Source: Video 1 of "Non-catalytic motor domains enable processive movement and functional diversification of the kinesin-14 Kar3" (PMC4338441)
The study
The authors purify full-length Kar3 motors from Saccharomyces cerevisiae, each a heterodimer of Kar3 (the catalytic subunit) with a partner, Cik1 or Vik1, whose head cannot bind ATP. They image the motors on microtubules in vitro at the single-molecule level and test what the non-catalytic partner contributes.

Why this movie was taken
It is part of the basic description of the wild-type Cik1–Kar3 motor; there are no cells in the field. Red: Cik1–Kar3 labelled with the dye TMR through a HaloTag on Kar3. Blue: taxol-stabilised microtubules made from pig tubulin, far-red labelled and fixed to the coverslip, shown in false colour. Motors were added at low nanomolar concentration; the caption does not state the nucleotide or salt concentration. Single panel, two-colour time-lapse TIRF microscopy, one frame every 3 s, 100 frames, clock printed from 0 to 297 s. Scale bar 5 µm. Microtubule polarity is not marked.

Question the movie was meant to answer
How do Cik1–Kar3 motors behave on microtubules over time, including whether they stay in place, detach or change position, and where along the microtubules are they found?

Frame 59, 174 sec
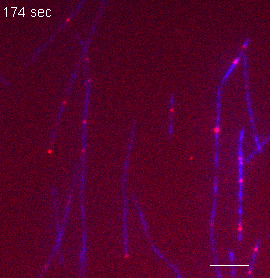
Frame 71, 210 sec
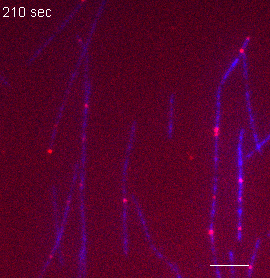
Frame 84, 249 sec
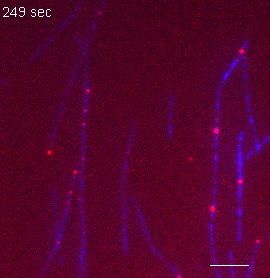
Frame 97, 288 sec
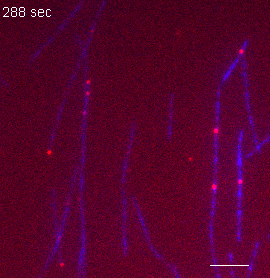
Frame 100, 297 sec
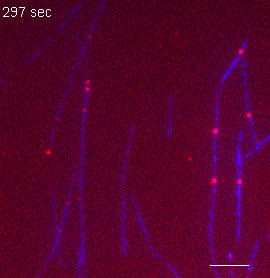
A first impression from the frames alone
A walking multi-motor group may leave a microtubule end, cross open glass as a unit and resume walking in the opposite direction on the neighbour. Seen: two close spots reach the end of the brightest lattice. At 195 s the bright focus sits at or slightly beyond the tubulin signal, with a dimmer spot behind it. By my earlier notes only a dim spot is left at 198 s, and in that frame a similarly bright focus appears on the long microtubule about 3.5 µm away, where none was present at 195 s. It then walks about 7 µm in the other direction with steady brightness. Established: a released protein of this size can diffuse a few micrometres within one 3 s interval, and single-headed Kar3 motors have a second, non-catalytic microtubule-binding partner. Inference: the motors may be physically linked, so the assembly survives release and is recaptured. A linked group able to change tracks would fit a role in capturing or crosslinking microtubules, but one event can be coincidence. A bright focus also present at 195 s at the small junction beside these microtubules is a rival source.

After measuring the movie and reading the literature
Motor cluster leaves one microtubule, lands on neighbour
In one event in one movie, a bright spot of yeast Cik1–Kar3 motors vanished from the end of a microtubule and within one 3-second frame a similarly bright spot appeared 3.5 µm away on the next microtubule and walked 7.5 µm the other way; that it is the same cluster, caught whole, is likely but was not seen directly.

Cik1–Kar3 walks to microtubule minus ends and lets go. Can a cluster that leaves one end be caught, still together, by another microtubule?

What could not be tested comes first. Frames are 3 s apart, so no flight was seen. No two-colour label exists here, so linkage is untested. No calls remain to open Figure 8 or the other unopened figures. And five other movies gave no repeat in the red or grey channel, 0 of 14 bright losses.

What is seen is one event. A group reaches the end of the brightest microtubule in frame 66. In frame 67 its leading spot is gone and a dim companion remains. In that frame a bright focus stands 3.5 µm away, at a site that was at background for the seven preceding frames. It walks 7.5 µm upward at 76 nm/s for 34 frames. Total brightness across the step is 6567 before and 5817 after; the leading spot alone matches more closely (5042, 4745), but that split is unstable in earlier frames. The rival junction focus is excluded, since both are present in frame 67.

Is it the same object? In this movie 3 of 11 bright losses are followed in the next frame by a matched landing within 6 µm; shifted data average 0.10 and never exceed 1 in 96 shifts. The excess is confined to a one-frame lag. Against this, 8 of 11 losses are unmatched, the equally bright loss at frame 6 has no equal landing, two of the three pairs involve very short tracks, and the limits were partly set after seeing pairs. With no distance limit P is 0.10. I put the same-object reading at about 80%.

Was it a linked motor team? The source paper counts teams of up to ten heterodimers and models tail linkage, so this is plausible. But the group nearly doubled in brightness between frames 60 and 61 and shed its dim spot on release, which does not look like one permanent unit, and an aggregate bearing active motors would look the same. The reversal needs no switch: neighbouring spots on each filament already move the same way. The second head is not tested.

The nearest work I opened is the source paper, which reports track switching where microtubules overlap. What is left as new is one likely transfer across a gap, with two weaker candidates. That is a modest extension of known release, rebinding and team behaviour, possibly favoured by methylcellulose (effect inferred). Mixed-colour teams imaged at under 100 ms would settle it.

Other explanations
1. Coincidence, an unrelated cluster landing from solution: about 15%. For: unmatched landings of flux about 3100 occur (frames 48, 99), most losses are unmatched, and other movies show no repeat. Against: none of the other 11 listed landings reaches flux 4000, and pairs exceed shifted data. One single-frame detection of flux 5142 at the lower field edge (frame 36) was left out as an edge fit.

2. Source is the junction focus: below 1%, both present in frame 67.

3. Faint bridging microtubule or a swinging end: about 3%. No filament in the high-gain all-frame blue mean; end stays at y 239.5-240.2. An unlabelled bridge cannot be excluded.

4. Carriage on a labelled microtubule fragment: about 1%. Co-moving blue excess 1.1 ± 2.5 on the new focus and -2.5 ± 4.0 on the group, without a clean positive control.

5. Same object, but a non-specific aggregate and not a motor oligomer: part of the 80%, perhaps a quarter of it. It walks at normal motor speed, so it carries active motors; that does not settle how they are joined.

6. Drift, duplicate frames: excluded.

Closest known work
Nearest, opened: PMC4338441 (source; keyword passages and three figures). Same motor, multi-heterodimer teams, end release, and track switching where microtubules overlap. Left as new: one likely transfer of a team across a 3.5 µm gap between separate microtubules.

PMC6037785 (opened, keyword passages): human kinesin-14 HSET–tubulin clusters, processive, with end dwell. Differs: clusters built with soluble tubulin; particle tracking ended at unbinding, and I saw no recapture in the returned passages.

PMC10281266 (opened, keyword passages): Cik1 and Vik1 give Kar3 distinct functions; no gap transfer in the returned passages.

PMC3762337 (abstract only): dynein reverses in antiparallel overlaps; filaments in contact.

PMC5216134 (abstract only): KlpA direction depends on context; here direction follows the track.

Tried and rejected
Junction focus as source: rejected. Drift or repeated frames: rejected. Labelled fragment as carrier: no co-moving blue, no clean positive control. Faint bridge: none seen. Overshoot: not trusted. The first pairing test missed the flagged event because the tracker joined the bright focus to the dim remnant and gave 2 pairs, P 0.021; the bright-only version was written after seeing this and gave 3 pairs. A check returned nothing. Other movies: no red or grey pair in 14 losses. Video 6's printed clock runs at 2 s per frame though its caption says 3 s. A re-run leaving out the flagged pair was not done; the remaining 2 pairs still exceed the null maximum of 1.

